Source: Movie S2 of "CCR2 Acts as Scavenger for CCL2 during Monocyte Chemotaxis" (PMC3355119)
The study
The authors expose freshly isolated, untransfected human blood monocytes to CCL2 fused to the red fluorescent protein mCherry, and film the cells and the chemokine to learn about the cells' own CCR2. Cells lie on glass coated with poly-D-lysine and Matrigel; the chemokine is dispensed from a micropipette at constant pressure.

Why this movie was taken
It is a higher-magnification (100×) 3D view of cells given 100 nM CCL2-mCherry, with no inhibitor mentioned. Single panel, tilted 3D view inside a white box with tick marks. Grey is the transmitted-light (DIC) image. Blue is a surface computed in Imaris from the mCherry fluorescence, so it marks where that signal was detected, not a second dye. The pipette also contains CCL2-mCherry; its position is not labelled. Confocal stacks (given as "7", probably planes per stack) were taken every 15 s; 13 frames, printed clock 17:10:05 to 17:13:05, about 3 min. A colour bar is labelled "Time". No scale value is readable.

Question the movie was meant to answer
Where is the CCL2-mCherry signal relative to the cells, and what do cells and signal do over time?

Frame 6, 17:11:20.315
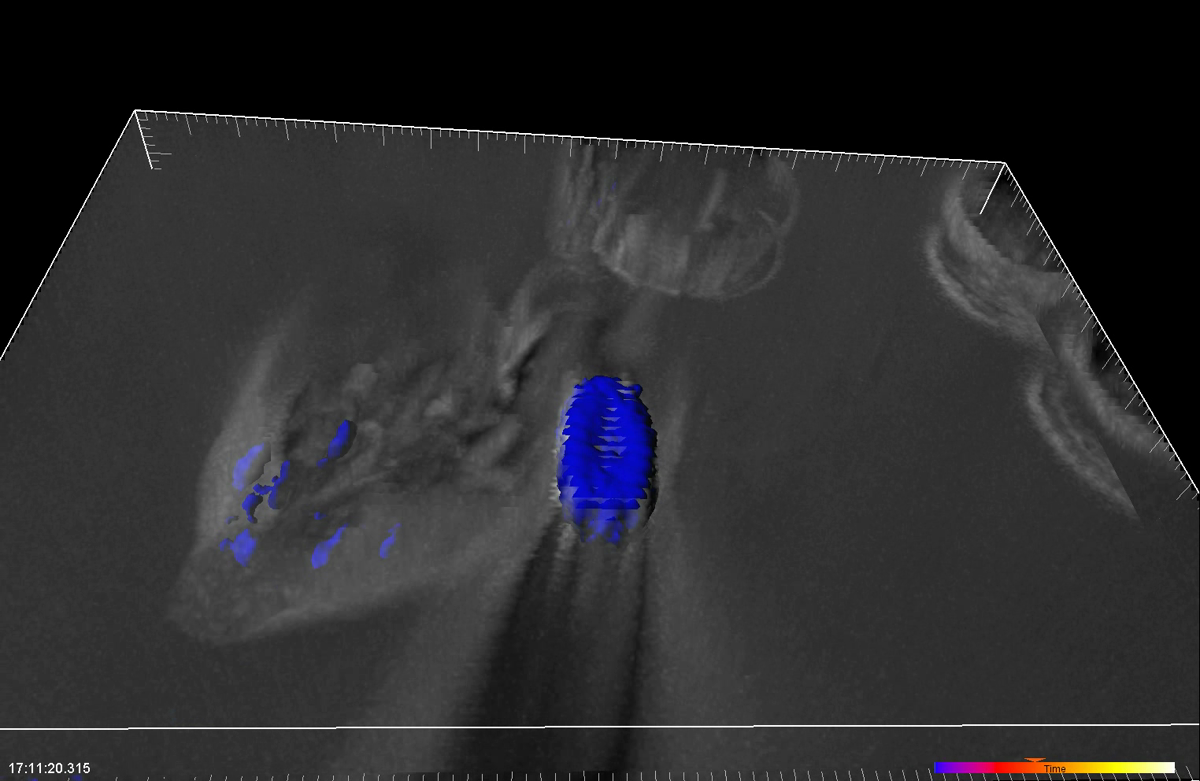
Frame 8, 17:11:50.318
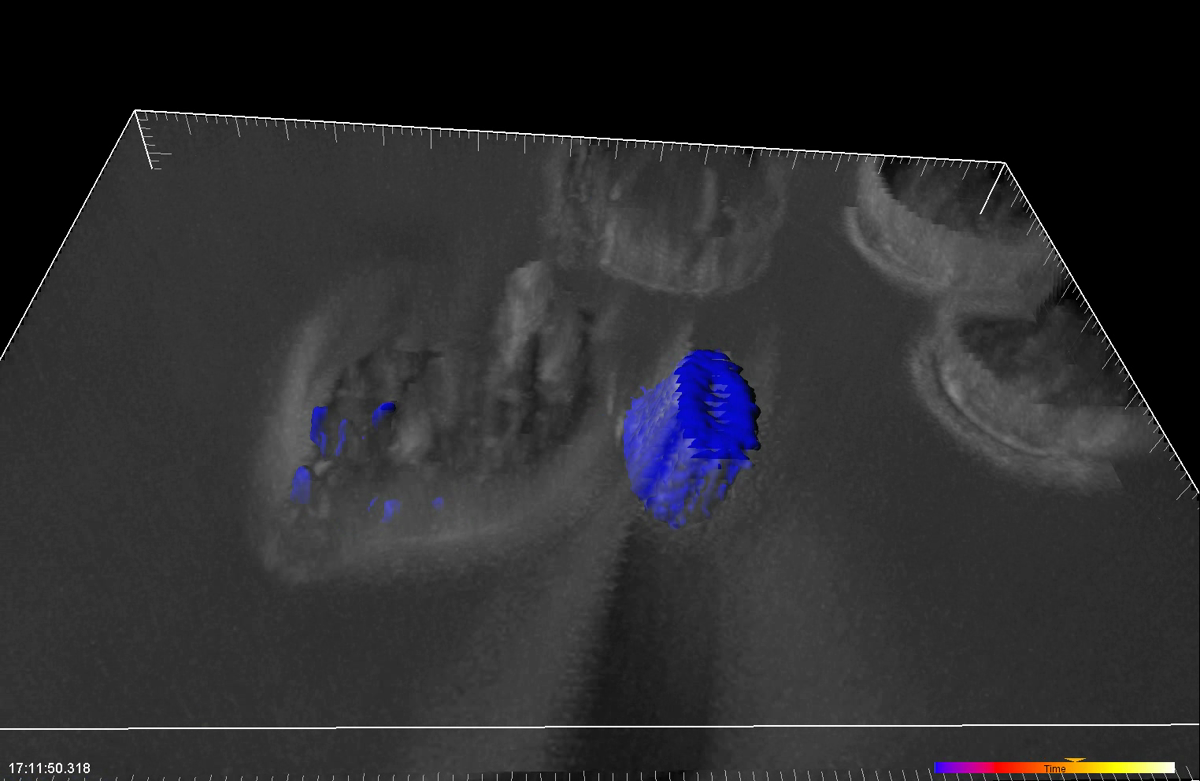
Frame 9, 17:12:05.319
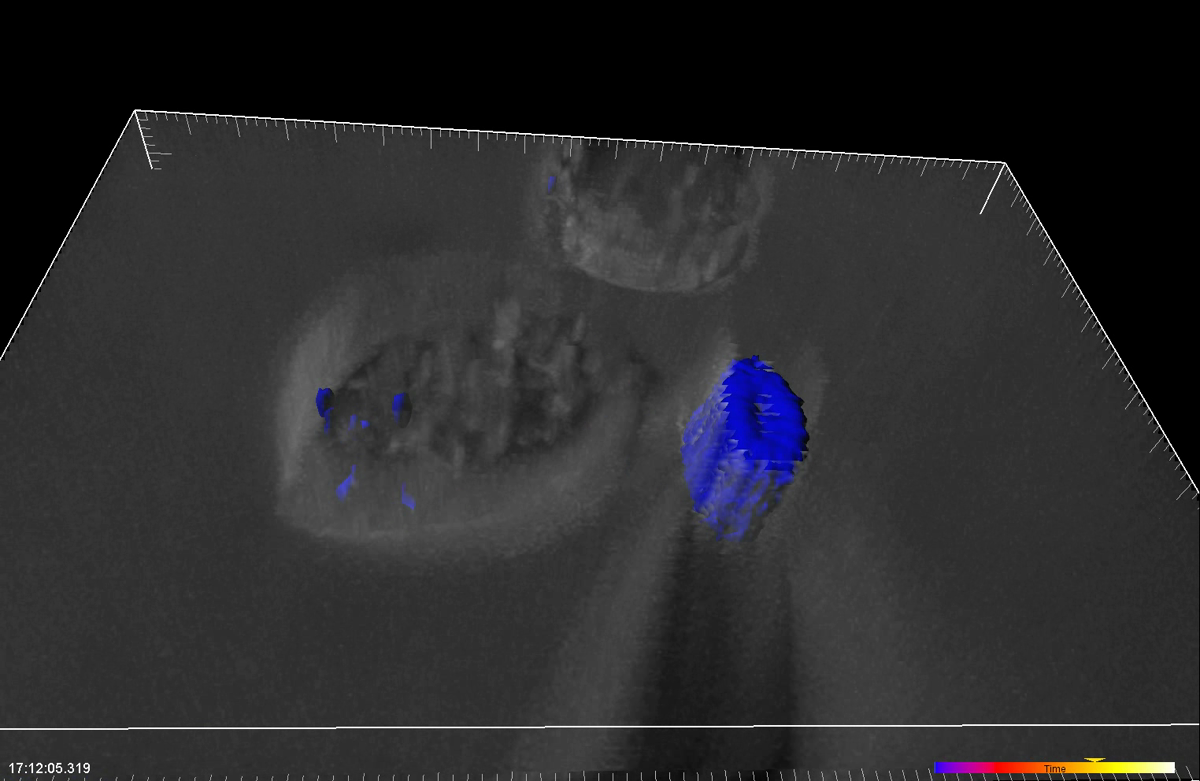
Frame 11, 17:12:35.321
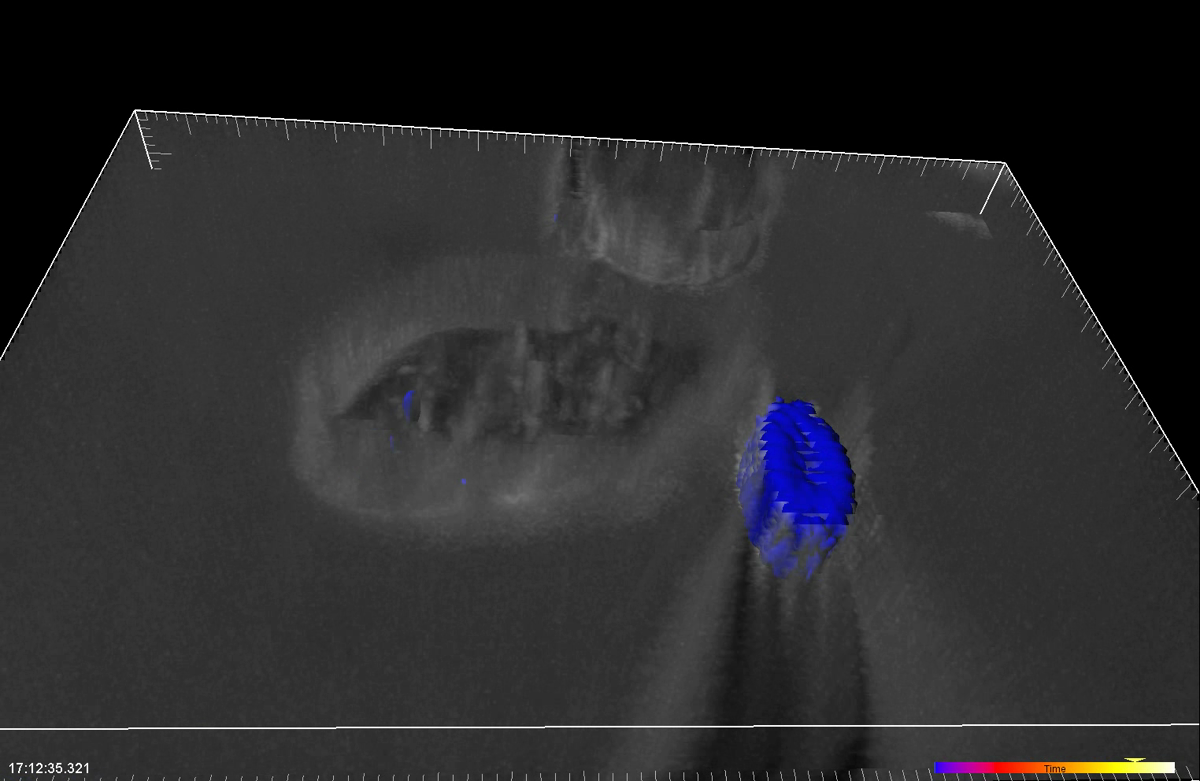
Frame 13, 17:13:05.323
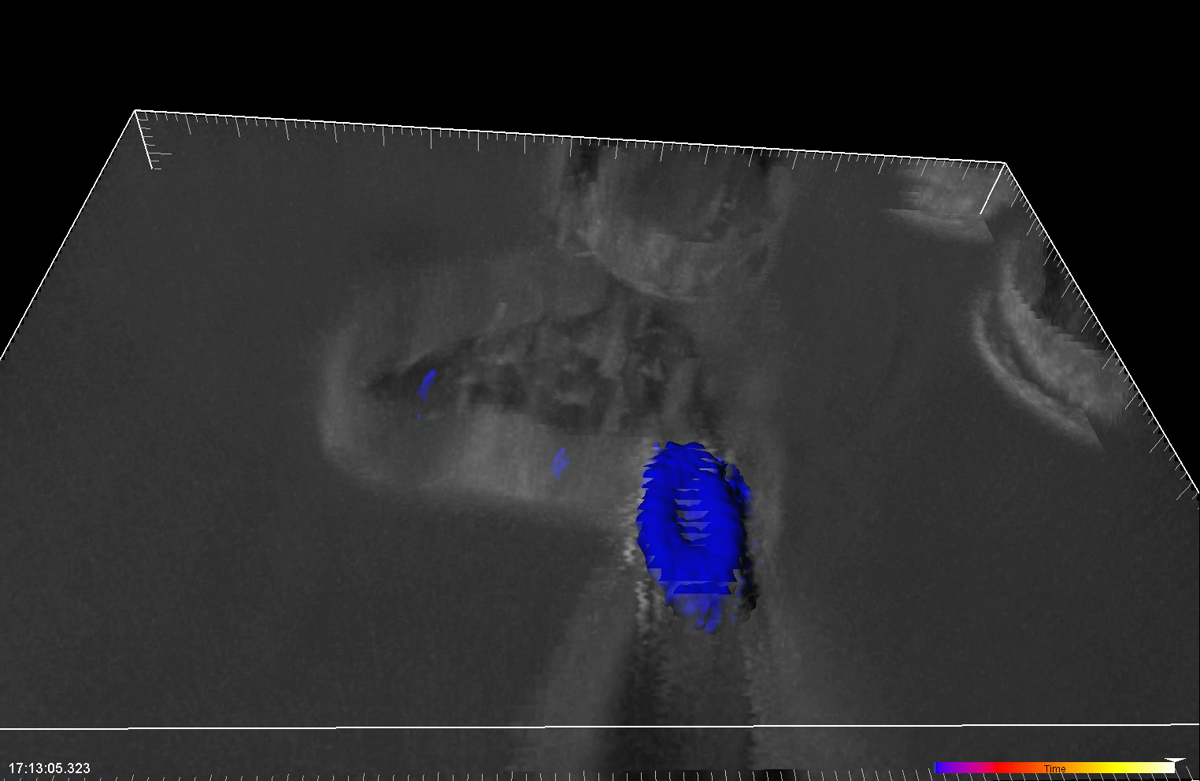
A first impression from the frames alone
One ligand patch keeps its station in the cell while its neighbours fade. Seen: from about 17:11:20 an elongated patch stays a similar short distance ahead of the rear of the folded body for roughly 1.5–2 min, through rounding, stretching and rear retraction. The rear-margin patches shrink and vanish, yet this patch is still present at the end and slightly longer. Inference: ligand clusters swept by rearward cortical flow should drift to the rear edge and collect there, and this one does not. It may be a separate compartment, such as endosomes held near the nucleus, while the patches that fade are surface clusters. Its identity before 17:11:20 is uncertain because several patches lie close together, and even later it is matched across 15 s gaps.

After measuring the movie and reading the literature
Swallowed chemokine rides along near the cell's rear
In one crawling monocyte, a spot of chemokine signal stays about the same distance ahead of the cell's rear for over two minutes, but so does a neighbouring spot while it can be seen, as expected for the cargo-filled endosomes that the paper already places at the rear.

A monocyte crawling toward CCL2-mCherry carries several ligand patches in its rear part. The first reader noticed that the innermost one keeps its place while others fade, and suggested an inner endosome versus surface clusters. The deciding tests (raw stacks, membrane and endosome markers, acid wash) cannot be run here, so identity and cause are untested.

Seen, in 1 patch of 1 cell: the patch lies 119 px (SD 10) ahead of the outer rear margin in 10 of 10 frames from frame 4, while moving about 210 px across the view. Linking is across 15 s gaps and weakest before frame 6. Against a fixed place, its distance to the dark face's tip is 31-32 px in frames 4-5 and 43-75 px later. Nor is the position special: one neighbour nearer the edge stays 48-67 px from the margin in 6 of 6 frames (4-9), though it lags the tracked patch slightly. Collection at the edge is not seen even for the patch that should show it.

The fading is real on screen but not clean. Other blue area falls from 2929 px at frame 6 to 34 px at frame 11, then returns to 238 and 332 px, the last almost all a new forward patch. The tracked patch is also smallest at frame 11, but loses less (64% against 99%), which favours the reader. Patches share one elongation direction (R=0.80), as axial blur would give, and the patch is shorter at the end than at frame 6.

Movie S1 gives raw red overlay at 5 s. In 1 cell over 200 s the rear cluster lies at 0.28 (SD 0.02) of cell length, drifting from 0.25 to 0.33 as the cell lengthens. Its area falls from 874 to 235 px and recovers to 655 px; whether by focus, threshold or new uptake is not shown. Antagonist-treated cells (3 of 3 in S6 frames viewed) show no patches.

The simplest reading is a group of ligand-filled endosomes in the cell's rear. The authors state this: intracellular structures in Movie S2, enlarging and gathering at the rear, moving to the new rear on reversal. So an endosome is plausible; that the fading neighbours are surface clusters has no support. Real loss remains open: clearance in S3 took roughly 8 min by pixel count, 15-20 min by the authors, against a 75 s drop here.

What is left as new is one patch's track in one cell. It is an ordinary detail of a reported phenomenon, with display effects a likely part of the contrast.

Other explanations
(1) Two compartments: a retained inner endosome and surface clusters lost at the margin. For: the inner patch is seen in all 10 frames and loses less area (64% against 99%, f6-f11). Against: the neighbour roughly holds station too, the inner patch is also smallest at f11, and the authors describe uptake into intracellular structures after perimeter binding at one minute. About 10%.
(2) Succession of different endosomes crossing the threshold at one preferred place. For: 15 s gaps, area varying 186-514 px, crowding before f6. Against: one compact patch at nearly the same offset each frame. About 25%, compatible with the best explanation.
(3) Real degradation or recycling of the faded cargo. For: in S3 the red pixel count falls from 1316 (frame 148, includes the pipette) to 388 (frame 197) and 44 (frame 246), roughly 8 min, faster than the authors' 15-20 min. Against: still slower than the 75 s drop from f6 to f11, and without continuing supply, unlike S2. About 25% as the main cause of fading.
(4) Bleaching. Against: a new patch and partial recovery at f12-13, and recovery in S1. Not directly testable, since the pipette refills and is far above threshold. About 10%.

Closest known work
PMC3355119 (source, opened; nearest): same movie, same compartment and rear position reported. Left as new: only the track of one patch and its neighbours in one cell, which the paper does not plot.
PMC6321256 (passages opened): CCL19-mRFP taken up with CCR7 within seconds and held in vesicles where ligand and receptor co-localise; same kind of uptake, different receptor and HEK293 cells, no rear position in passages read.
PMC11850004 (passages opened): CCR7 and beta-arrestin reach early endosomes in HEK293 cells; supports endosomal residence, not spot position.
PMC2671458 and PMC3619129 (search abstracts only): flotillin membrane domains gather in the leukocyte uropod; rear clustering known, but of raft proteins.
PMC6356856 (search abstract only): Cxcr1 internalisation in zebrafish neutrophils; an attempt to open it returned an unrelated article, so it is not relied on.

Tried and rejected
Brightness of the blue patches as ligand amount: rejected, it is a thresholded, shaded surface. Growth of the patch: rejected, longer only against f7-f11 and shorter than f6. Pipette area (about 12,000-16,000 px) as bleaching control: rejected, refilled and far above threshold. First S1 segmentation lost the cell in most frames and was replaced by a cropped one with drawn outlines. Single-spot linking in S1 was not attempted: spots merge and split after smoothing. Microtubule-organiser search gave no monocyte match. Correction: an earlier draft gave the S1 recovery as 679 px at frame 179; a check gives 651 px at frame 179 and 655 at frame 176.

